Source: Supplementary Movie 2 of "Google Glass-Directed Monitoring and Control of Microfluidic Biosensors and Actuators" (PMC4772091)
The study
The authors build hardware and software that send sensor readings, images and videos from liver- and heart-on-a-chip devices to Google Glass, and let the wearer operate valves from it. The heart-on-a-chip holds neonatal rat cardiomyocytes (2-day-old Sprague-Dawley) seeded on a gelatin methacryloyl (GelMA) hydrogel layer containing carbon nanotubes, in a perfused microfluidic chamber.

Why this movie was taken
It is one of a set recording the cells under different conditions. Here the bioreactor had been taken out of the 37 °C incubator and kept at 23 °C (room temperature) for 30 min; no drug is stated for this condition. The view comes from a mini-microscope made from a webcam with its lens inverted, fitted under the chamber. No fluorescent marker is described. It is a single panel, seen as a screen recording: the black border, the icons at right and the "Recordable.mobi" watermark are not part of the sample. No clock or scale bar is visible; the frame interval is not given. Many frames are repeats (about 42 distinct of 318).

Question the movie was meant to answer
What is the contractile activity of the cardiomyocyte layer in this temperature condition: is there movement and, if so, how often, how regularly and where?

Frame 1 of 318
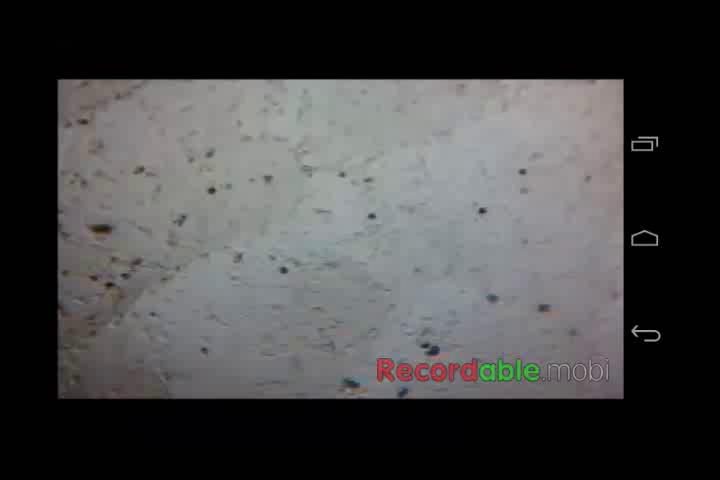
A layer of neonatal rat cardiomyocytes sits on a carbon nanotube-GelMA hydrogel, cooled to 23 °C for 30 min. In such cultures, pacemaker-like cells depolarise spontaneously, and gap junctions pass the action potential to their neighbours. Calcium entering through L-type channels triggers further release from the sarcoplasmic reticulum, sarcomeres shorten and pull on the soft gel, and SERCA and Na⁺/Ca²⁺ exchange then clear the calcium so the cells relax. In other work, nanotubes stiffen the gel and improve electrical coupling, which favours synchronous beating.

Cooling should slow nearly every step: pacemaker depolarisation, conduction, myosin cycling and calcium removal. The layer might therefore beat slowly, irregularly, only in patches, or not at all, and the movie tests which.

The unstained cells show only by how they refract and absorb light. The faint, short streaks, many roughly parallel in the lower half, are probably edges of spread cells or texture in the gel. The compact dark bodies scattered over the layer are probably rounded or dead cells or nanotube clumps; they need not contract themselves, but those attached would be carried by a contracting layer, making them useful tracers. One still frame cannot separate rest from contraction, so beating remains undetermined here.

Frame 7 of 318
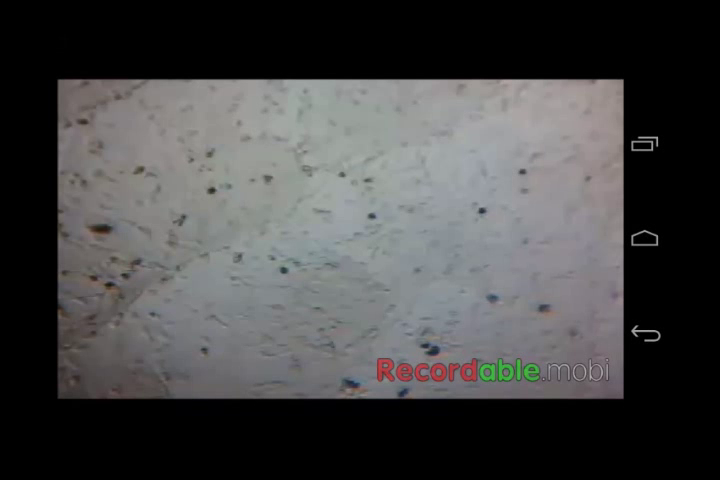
The layer shows no contraction over this interval: the dark bodies keep their positions and spacing, both in the sparser region and among the parallel streaks, with no shift that comes back as a twitch would. The streaks only look crisper partway through, everywhere at once and without moving, which is the video encoding refining its picture and not cells shortening.

This fits cells resting between beats, with calcium held low by SERCA and Na⁺/Ca²⁺ exchange and the sarcomeres relaxed. It fits equally well with a layer that cooling has silenced, or with shortening too weak to move the gel visibly at this resolution. Several of these frames are probably repeats, so the stretch of real time sampled may be shorter than one slow beat cycle. Stillness here therefore sets no beat rate and does not yet show arrest.

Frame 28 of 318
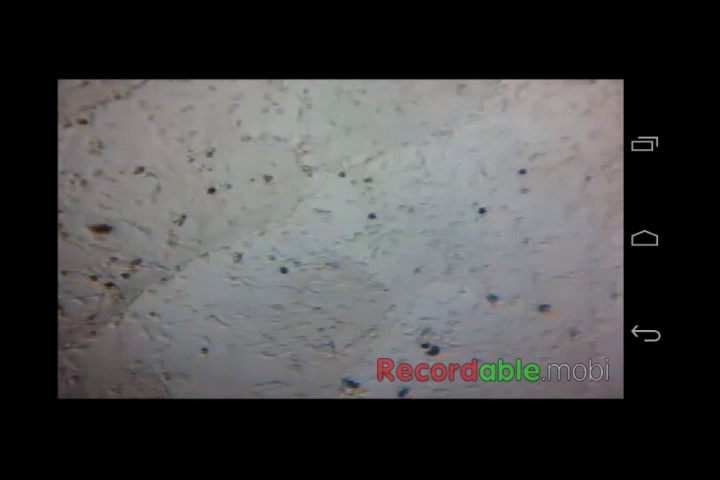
The cardiomyocyte layer still shows no beat. The dark bodies keep the same spacing on both sides of the diagonal boundary and among the parallel streaks, so these frames catch neither a wave crossing the layer nor a local patch pulling on the gel. The streaks gain a little more definition without moving, again the encoding and not shortening.

The unchanged spacing also argues against a slowly building contracture, in which poorly cleared calcium would keep the sarcomeres shortened and draw the tracers together. A steady tension set before recording would not show.

In other cardiac preparations, cooling slows calcium removal and cross-bridge detachment, so each twitch lasts longer and should be easier to catch. That tilts the reading slightly towards long pauses or silence, probably from slowed pacemaker depolarisation. Yet only a few distinct images sample this stretch, and weak shortening could go unresolved, so arrest remains unproven.

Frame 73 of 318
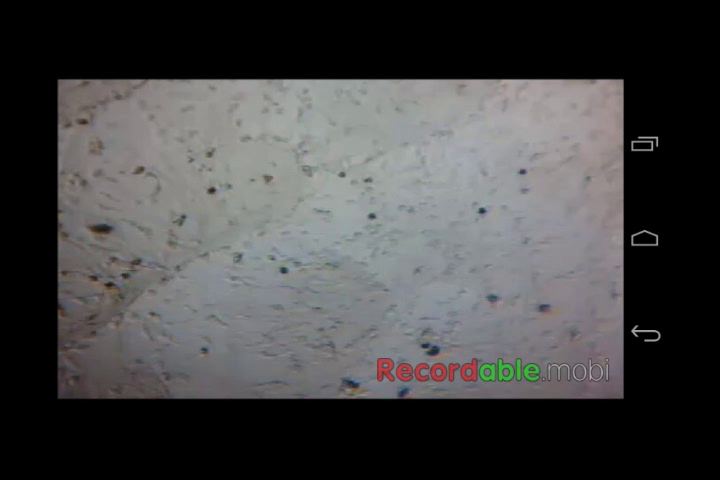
The cardiomyocyte layer remains mechanically quiet across this longer interval. The close pair of dark bodies keeps its gap, and isolated bodies stay fixed relative to the streaks around them, so no patch visibly shortens or pulls on its neighbours. Slight changes in streak sharpness come without displacement and are no evidence of contraction.

None of the dark bodies drifts either. They are therefore probably attached or settled in the chamber, which supports their use as tracers, although bodies not joined to contractile cells would miss a weak local twitch.

Continued quiet adds a little weight to long pauses or silence. One possible cause, beyond slowed pacemaking, is that cold slows the Na⁺/K⁺-ATPase. The resulting partial depolarisation could inactivate sodium channels and make cells harder to excite. The movie shows neither voltage nor calcium, so electrical activity without visible shortening also remains possible. With few distinct images, a beat between samples cannot be excluded.

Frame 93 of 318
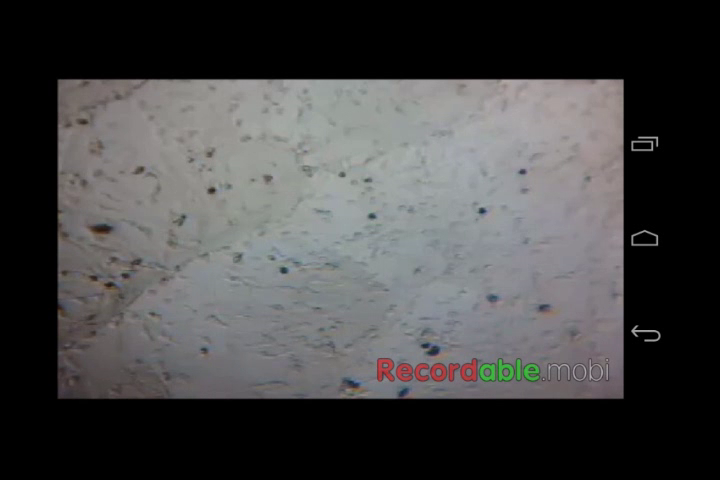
The cardiomyocyte layer stays mechanically quiet. The close pair of dark bodies, the isolated ones around it and the short streaks between them all hold their positions, so no coordinated twitch or local pull on the gel is visible. The only difference is a slight change in image texture, without displacement, as expected from video encoding.

The quiet also gives no sign of uncoordinated activity. If cooling had broken conduction into independently firing patches, neighbouring tracers might shift by different amounts, and none does. Weak calcium waves within single cells could still go unseen, because they may shorten only part of a cell and barely strain the gel.

Long rest or suppressed pacemaking thus remains slightly favoured over patchy beating here, but with so few distinct images the layer's rate and arrest are both still unsettled.

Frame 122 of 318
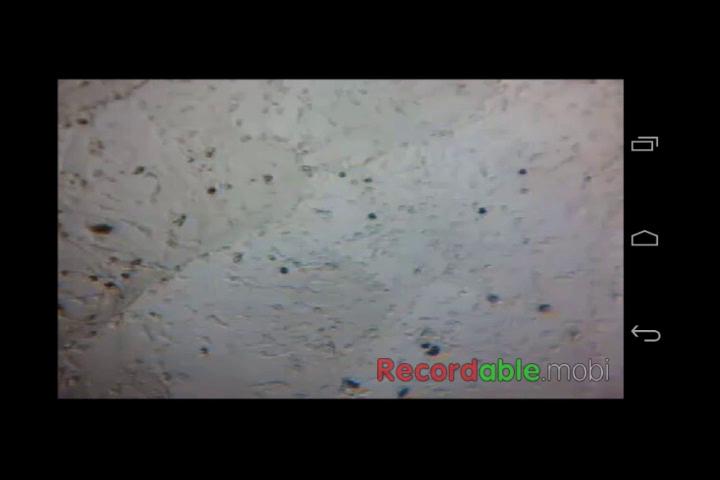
The cardiomyocyte layer still shows no beat. The isolated dark bodies, the close pair and the short streaks between them keep the same positions throughout this stretch. The bodies also keep their outlines and relative sharpness, so there is no sign of the gel heaving towards or away from the lens, as a layer pulling mainly out of plane might make it do.

The stillness is not that of a field that never contracts. The companion recordings made 10 min into room temperature, and at 37 °C after doxorubicin, show the same large dark bodies and the same diagonal boundary, and there the layer visibly pulls the bodies out and lets them back. Here those landmarks stay put, so this field holds working myocytes that are quiet in these images. The order of the recordings beyond their labels is not known, and whether these cells would recover needs rewarming or pacing. With so few distinct images, a rare beat between samples also remains possible, so the evidence for long pauses or arrest grows only a little.

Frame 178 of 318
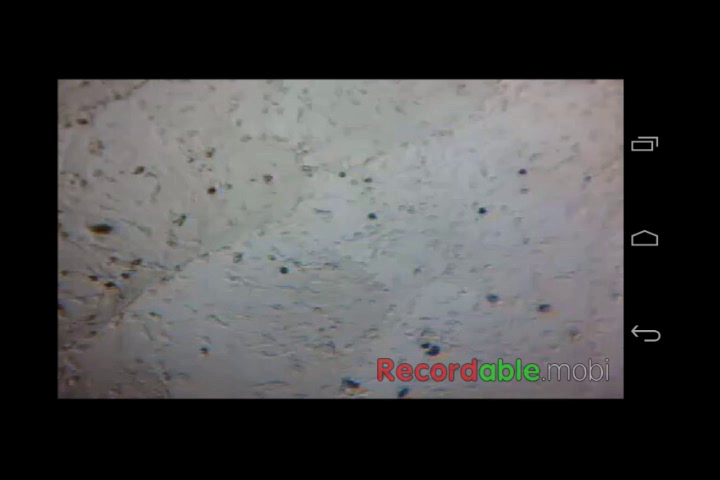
The cardiomyocyte layer remains mechanically quiet in the longest stretch between notes so far. The close pair of dark bodies, the isolated bodies around it and the short streaks between them keep their positions and spacing. The streaks become marginally crisper in the last frame without shifting, which is the encoding refreshing the picture and not a change in the cells.

One alternative to silence is tension without visible shortening, with a nanotube-stiffened gel anchored to the chamber floor holding the cells nearly isometric. The companion recordings of the same field count against this: when the layer beats there, at 10 min of room temperature or at 37 °C after doxorubicin, the fastest-moving parts shift by about 0.3% of the field width, and here nothing coherent exceeds about 0.06%. The gel therefore does yield to beats of ordinary strength. Moderate cooling also strengthens individual contractions in pig heart down to 22 °C, probably through higher calcium (PMC13006654), so cold alone need not make beats invisible. Much weaker twitches could still be missed. Long pauses or failed pacemaking remain favoured, probably with relaxed sarcomeres, but the few distinct images cannot establish arrest.

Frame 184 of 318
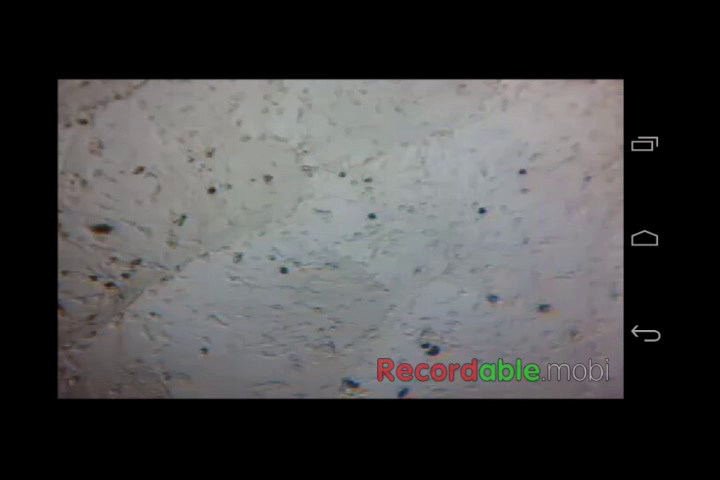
The cardiomyocyte layer shows no contraction over this short interval. The dark bodies in the sparser region and the close pair near the lower edge keep their positions and spacing, so the cells are not visibly pulling on the gel.

The faint streaks between these bodies lose contrast together by the last frame. Relaxing or flattening cells could in principle refract less light, but relaxation should also let the attached tracers shift back, and none moves. Cells letting go of the gel should round up or leave gaps, and neither appears. The softening is therefore best explained by video encoding and says nothing about calcium or tension.

So brief a sample adds almost nothing to the case for long pauses or cold-suppressed pacemaking. It is compatible with relaxed cells between rare beats as much as with arrest.

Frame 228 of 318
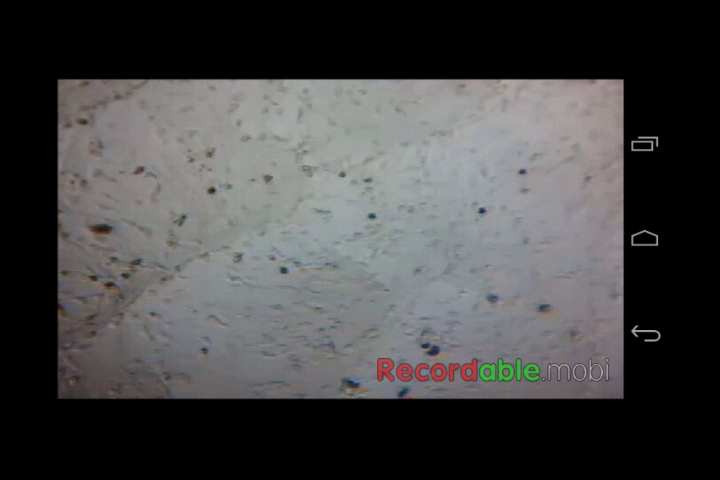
The cardiomyocyte layer again shows no contraction. The dark bodies clustered along the diagonal boundary, the elongated body beyond it and the short streaks on either side all keep their positions and spacing, so no twitch crosses the boundary or stays confined to one side.

The boundary is a useful place to look. It may be an edge or fold in the gel, which is a guess, but in the companion recording at 37 °C after doxorubicin the same boundary is among the places that move most when the layer beats. Its stillness here therefore counts clearly against a beat of that strength in these images. It also counts against a region that simply holds few myocytes, because this field does contract in the companion recordings, including one at 10 min of room temperature, even though neonatal heart preparations usually also contain non-beating fibroblasts, which cannot be told apart here. Long pauses or cold-suppressed pacemaking are the better reading. With few distinct images, arrest remains unproven.

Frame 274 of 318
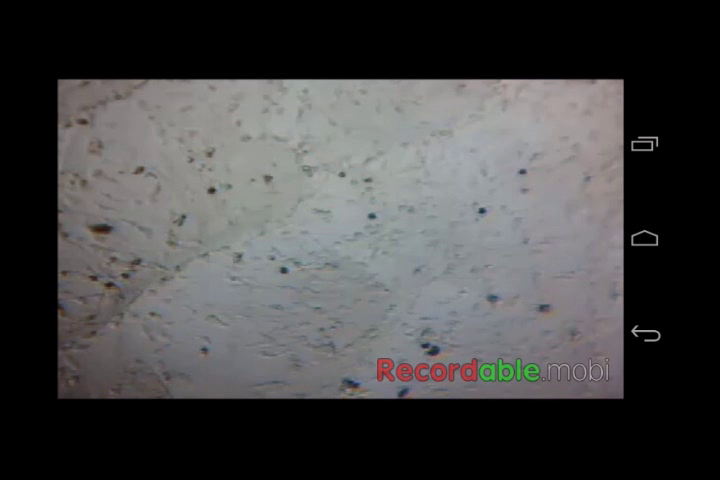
The cardiomyocyte layer again shows no beat over this long stretch. The dark body beside the long streaks, the isolated one nearer the lower edge and the forked body across the boundary keep the same spacing throughout. The cells between them are therefore not visibly shortening or holding new tension.

The fine streaks sharpen slightly partway through and lose a little contrast again by the last frame. A recurring change like this could be mistaken for a slow rhythm, but a twitch should carry attached tracers out and back, and none moves. The sharpening also recurs at a fixed interval of 59 frames, with the same spacing in the companion recordings whether or not the cells beat, so it is the encoder's refresh cycle and not a beat.

The simplest reading is still a relaxed layer in a long pause or with pacemaking suppressed by cold. The same field contracts at 10 min of room temperature in a companion recording, which fits a loss of beating as the cells spend longer in the cold. Sparse sampling leaves a rare beat possible, and without an untreated 37 °C recording or rewarming, the quiet cannot be pinned on cooling itself.

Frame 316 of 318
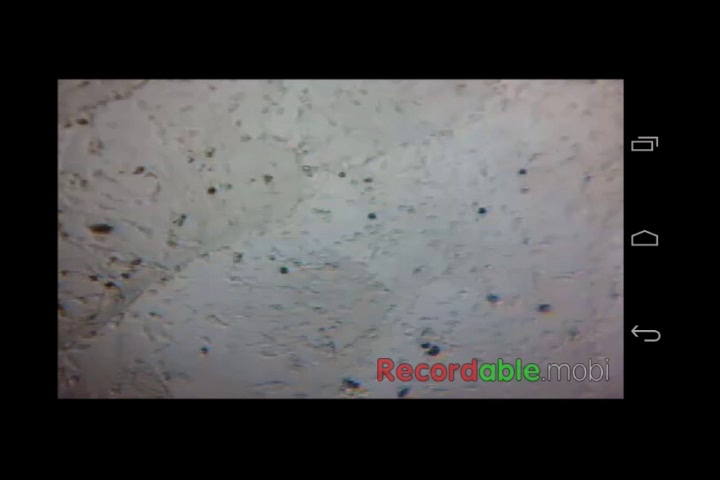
The cardiomyocyte layer ends the recording as it began, with no visible beat. The forked body, the dark bodies along the diagonal boundary, those among the parallel streaks and both members of the close pair keep their spacing and distinctness, so there is no general twitch and no local pull.

Across the movie, then, the sampled images give no beat rate, no rhythm and no site where contraction starts. They also show no lasting change in tension, since the tracers end where they started. The same field does beat in companion recordings: three displaced episodes within 49 frames at 10 min of room temperature, and two main ones within 315 frames at 37 °C after doxorubicin. If all were recorded at one rate, either pace should have produced at least one beat here. The best-supported reading is a mechanically quiet layer, probably with relaxed sarcomeres and pacemaking slowed or suppressed after 30 min at 23 °C. Very rare beats falling between distinct images, or twitches several times weaker than those in the companions, remain possible; a field without working myocytes does not. Comparing the same field untreated at 37 °C, then rewarming or pacing it, would test whether the suppression is due to cold and reversible.

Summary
In a working cardiomyocyte layer, pacemaker-like cells depolarise spontaneously and gap junctions spread the action potential. Calcium entry and release make sarcomeres shorten and pull on the gel, then SERCA and Na⁺/Ca²⁺ exchange clear the calcium. Cooling slows these steps; in pig heart, beating is markedly slower at low temperature while each contraction is stronger down to 22 °C (PMC13006654). The movie shows only the mechanical outcome, with no view of voltage or calcium.

From frame 1 to frame 316 (no clock is given), the layer shows no visible beat. Dark bodies along the diagonal boundary, among the parallel streaks and in the close pair keep their spacing at frames 73, 122, 228 and 316, so no twitch, travelling wave or slow contracture is seen. Nothing coherent shifts by more than about 0.06% of the field width. Streaks sharpen between frames 1 and 73 and later change slightly without moving, partly on a fixed 59-frame cycle set by the video encoding.

Companion recordings of the same field, at 10 min of room temperature and at 37 °C after doxorubicin, do beat, with the fastest-moving parts shifting by about 0.3% of the field width. The best reading here is therefore a quiet layer of working myocytes, probably relaxed, with pacemaking slowed or suppressed after 30 min at 23 °C. A rare beat missed by sparse sampling, or a much weaker twitch, remains possible.

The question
The movie answers the question for the images it contains: the layer has no visible contractile movement anywhere in the field, although the supplement's title speaks of beating, so no beat rate, regularity or site can be given. Frames 1, 73, 122, 228 and 316 show this best, because the same dark bodies hold their positions on both sides of the boundary. The 10 min recording has three displaced episodes in 49 frames, and the doxorubicin one has two main episodes in 315. If the frame rates match, which is likely but not stated, at least one beat would be expected here at either pace.

Arrest is not proven. Many of the roughly 42 distinct images are encoding refinements of one picture, so independent views are few, although stillness itself may be why few new images were stored. Loss of beating between 10 and 30 min fits cooling, but there is no untreated 37 °C recording and no rewarming, so time out of the incubator or other changes cannot be excluded.

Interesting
Neither side of the boundary shows isolated twitching, although the boundary is among the places that move most in the doxorubicin recording. Failed conduction with surviving pacemakers should leave some patches beating, so suppressed initiation or excitability is a better guess. Confidence is low. Calcium or voltage imaging with pacing during cooling and rewarming would test it.

Many streaks below the boundary run roughly parallel, and they are more numerous here than in the companion recordings of the same field. A permanent gel texture should appear in all three, so a difference in focus or in the cells is more likely. Confidence in the pattern is moderate, but low in its cellular origin. A focus series, with staining for α-actinin, connexin 43 and a fibroblast marker, would distinguish these.

The dark bodies do not drift here, and the largest recur in nearly the same places in the companion recordings, where they move with the beating layer. They are therefore probably attached to it or to the gel, with moderate to high confidence. Whether they are dead or rounded cells or nanotube clumps is unknown; viability dyes and Raman imaging for nanotubes would tell.

